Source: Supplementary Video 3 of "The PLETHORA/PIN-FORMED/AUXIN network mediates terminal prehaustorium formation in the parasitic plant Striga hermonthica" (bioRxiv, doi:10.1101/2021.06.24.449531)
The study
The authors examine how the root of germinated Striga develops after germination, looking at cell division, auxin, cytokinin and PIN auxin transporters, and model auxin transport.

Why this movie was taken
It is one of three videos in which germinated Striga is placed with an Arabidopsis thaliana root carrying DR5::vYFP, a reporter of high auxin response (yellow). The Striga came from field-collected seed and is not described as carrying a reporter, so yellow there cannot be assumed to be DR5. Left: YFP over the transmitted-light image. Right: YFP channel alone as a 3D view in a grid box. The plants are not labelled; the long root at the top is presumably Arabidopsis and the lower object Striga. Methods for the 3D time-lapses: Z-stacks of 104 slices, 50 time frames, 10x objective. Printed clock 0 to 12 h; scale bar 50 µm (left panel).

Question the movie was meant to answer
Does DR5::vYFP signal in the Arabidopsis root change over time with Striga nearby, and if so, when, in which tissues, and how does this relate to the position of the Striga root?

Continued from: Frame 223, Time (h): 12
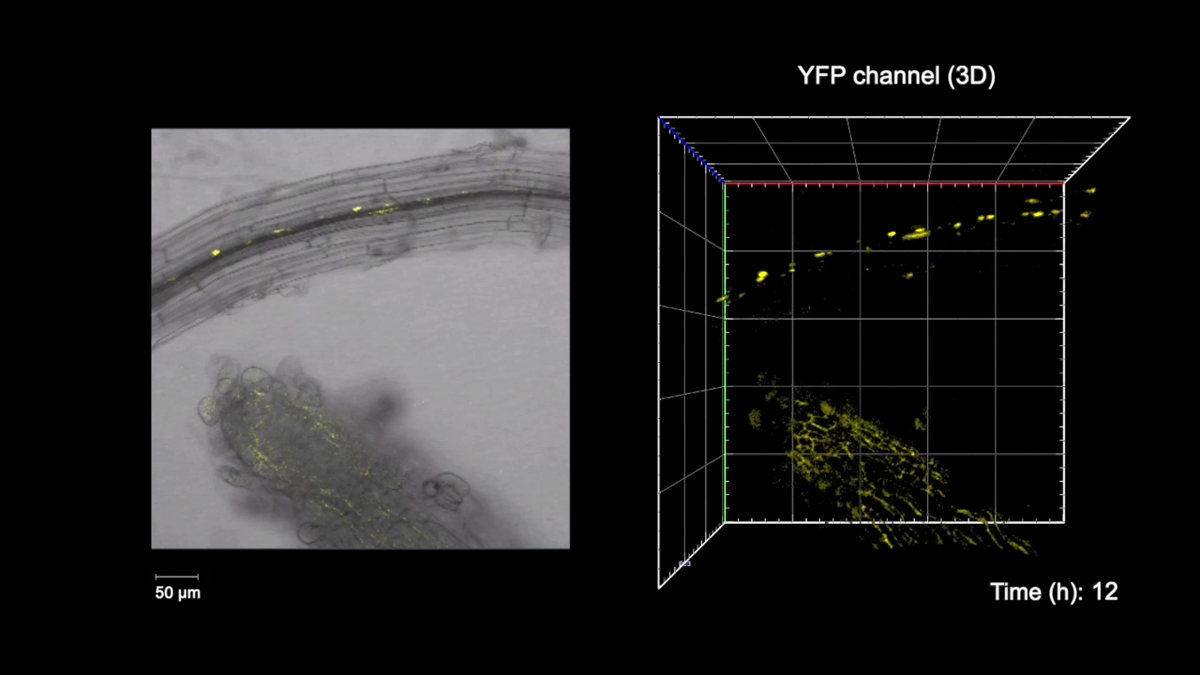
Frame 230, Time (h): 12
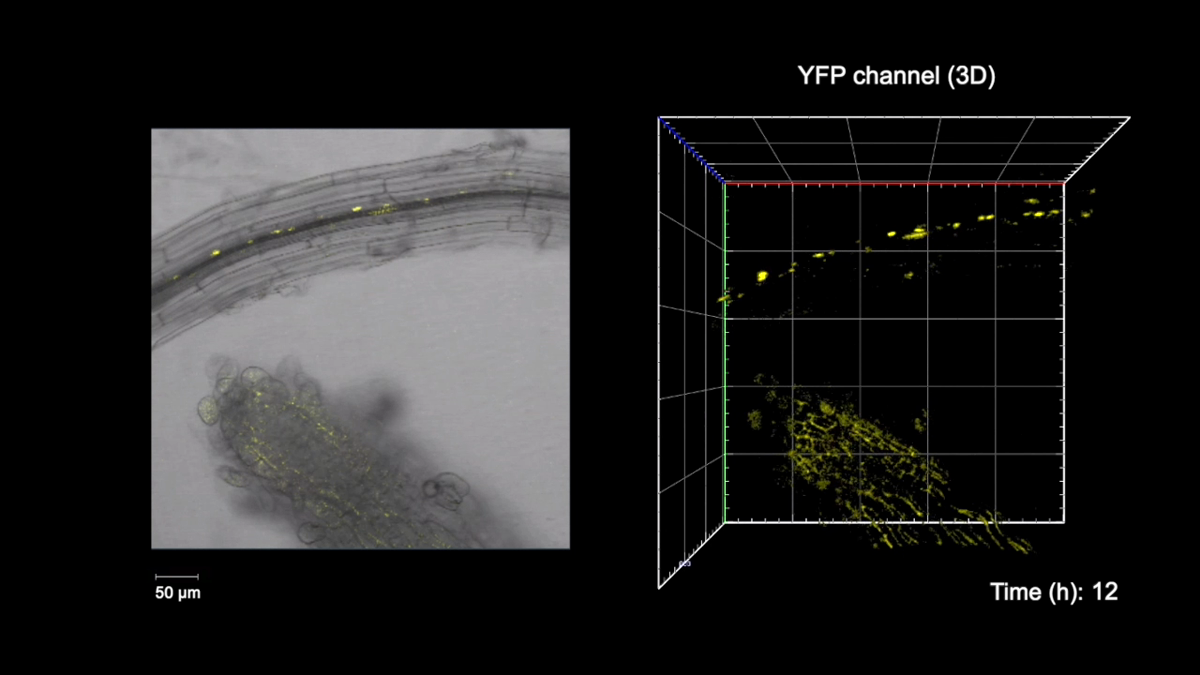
The Arabidopsis root keeps its strong auxin response in the stele in this part of the 12 h reading, and the margin facing the parasite shows only the very faint scatter seen before. Beside the mid-root bright source, the streak breaks into small dots in the focal plane, and nearer the Striga a streak gives way to separate spots. The 3D view shows almost no matching change, so slightly different depths of the same cells are being seen, not new DR5 expression. At the far end, the outermost two sources weaken, one markedly, while their neighbours hold. Given this region's earlier disappearances and returns, movement out of the imaged volume is likelier than falling auxin response.

The presumed Striga tip is almost stationary, moving less than 1 µm. Its polygonal network brightens by about a tenth around the tip and slightly more behind it, which is near the point-to-point fluctuation and follows a dip just before, so it is weak evidence on its own for further accumulation.

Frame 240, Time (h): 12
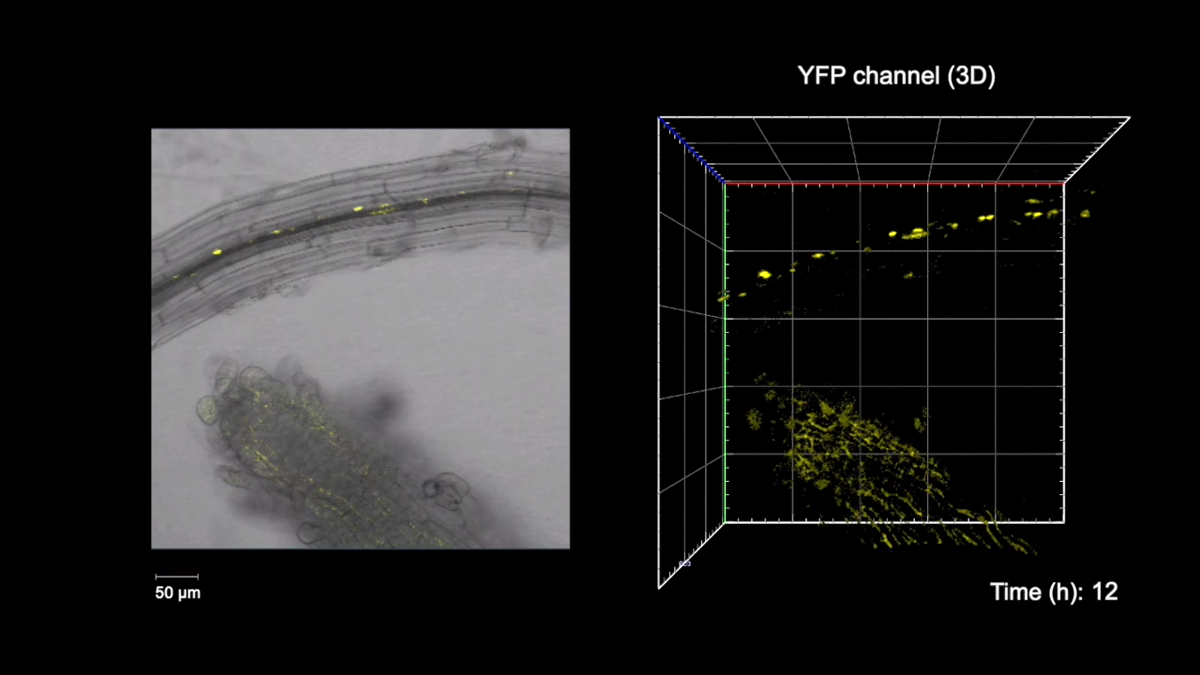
The Arabidopsis root still holds its strong auxin response along the stele in the closing part of the 12 h reading. At the far end, one of the two weakened DR5 sources partly recovers while the other stays faint. That modest return favours movement through the imaged volume over falling auxin response for the first source, but leaves the second undecided.

Nearest the Striga tip, the source becomes more compact and shifts by only a few micrometres. It looks stronger in the focal plane without a clear gain in 3D, so nuclei drawing together or changing depth explain it better than a local response. The source on the flank away from the parasite also brightens mainly in the overlay, as if coming into focus. Along the margin facing the parasite, the very faint scatter is again somewhat stronger, but it stays far below the stelar sources and is probably autofluorescence.

The presumed Striga tip moves less than 1 µm. Its network gains a little more around the tip while the tissue behind stays level, so the late rise is concentrated in the youngest tissue.

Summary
The Arabidopsis root carries auxin along its stele, and DR5::vYFP reports transcriptional response there. From 0 to 12 h the strong signal stayed along the vascular strand, with no sustained gain. Sources slid, overlapped and separated while cell walls held still, most likely nuclei moving in long cells. Some dimmed and returned, which fits movement in depth. Summed stelar signal fell by roughly a quarter, unevenly along the root; overlap and exit from the imaged volume probably contribute, and the nearly steady mid-root argues against uniform bleaching.

The presumed Striga tip advanced about 80 µm, mostly toward the host, half of it in the first 3 h. It slowed smoothly from about 16 µm/h to 1–2 µm/h. The gap narrowed from about 120–135 µm to 40–60 µm without contact. Its weak fluorescence rose steeply from about 4 to 8 h, then more slowly; at the tip it nearly doubled again by 12 h. This is probably autofluorescence, since no reporter is described in Striga.

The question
The movie answers partly. In this root, over 12 h without contact, stelar DR5 changes in position and visibility but does not strengthen as Striga approaches. In the stretch nearest the tip, signal falls by about a third after 3 h, and three bright sources there become one compact source by 12 h, probably by overlap. Outside the stele, two weak signals do grow on the facing side: a speck beside a surface patch, from about 3 h, and a very faint scatter along the outer margin after about 9–10 h. They rise with the Striga's fluorescence, so autofluorescence is likelier, but weak facing-side DR5 cannot be excluded. One root, with no Striga-free control, leaves later or contact-dependent responses open.

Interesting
1. From 3 to 12 h the Striga tip advanced about 40 µm while a cell pair roughly 190 µm behind moved about 6 µm, and most cells between moved by intermediate amounts. Tissue there is probably elongating and slowing. Haustorium induction in related parasites stops root growth and swells the tip (PMC8070214); no clear swelling is seen, and ageing or imaging stress could also slow growth. Confidence is high for unequal movement, moderate for elongation, low for cause. Wall tracking with and without a host would test it.

2. Striga fluorescence rose while its growth slowed, and faint host-margin signal followed later. Wall phenolics, light stress or differentiation could explain it. Confidence is high for the rise, low for its cause. Spectral imaging, a reporter-free host and varied light dose would separate these.

3. Three DR5 sources nearest the tip drew together between about 8 and 12 h. In lateral root founding, paired pericycle nuclei migrate toward their common wall before dividing (PMC8227676). That, or chance transport, could bring sources together here, with or without the parasite. Confidence is moderate for convergence, low for founding, because reporter localisation is not stated. Nuclear and membrane markers with a Striga-free control would test it.

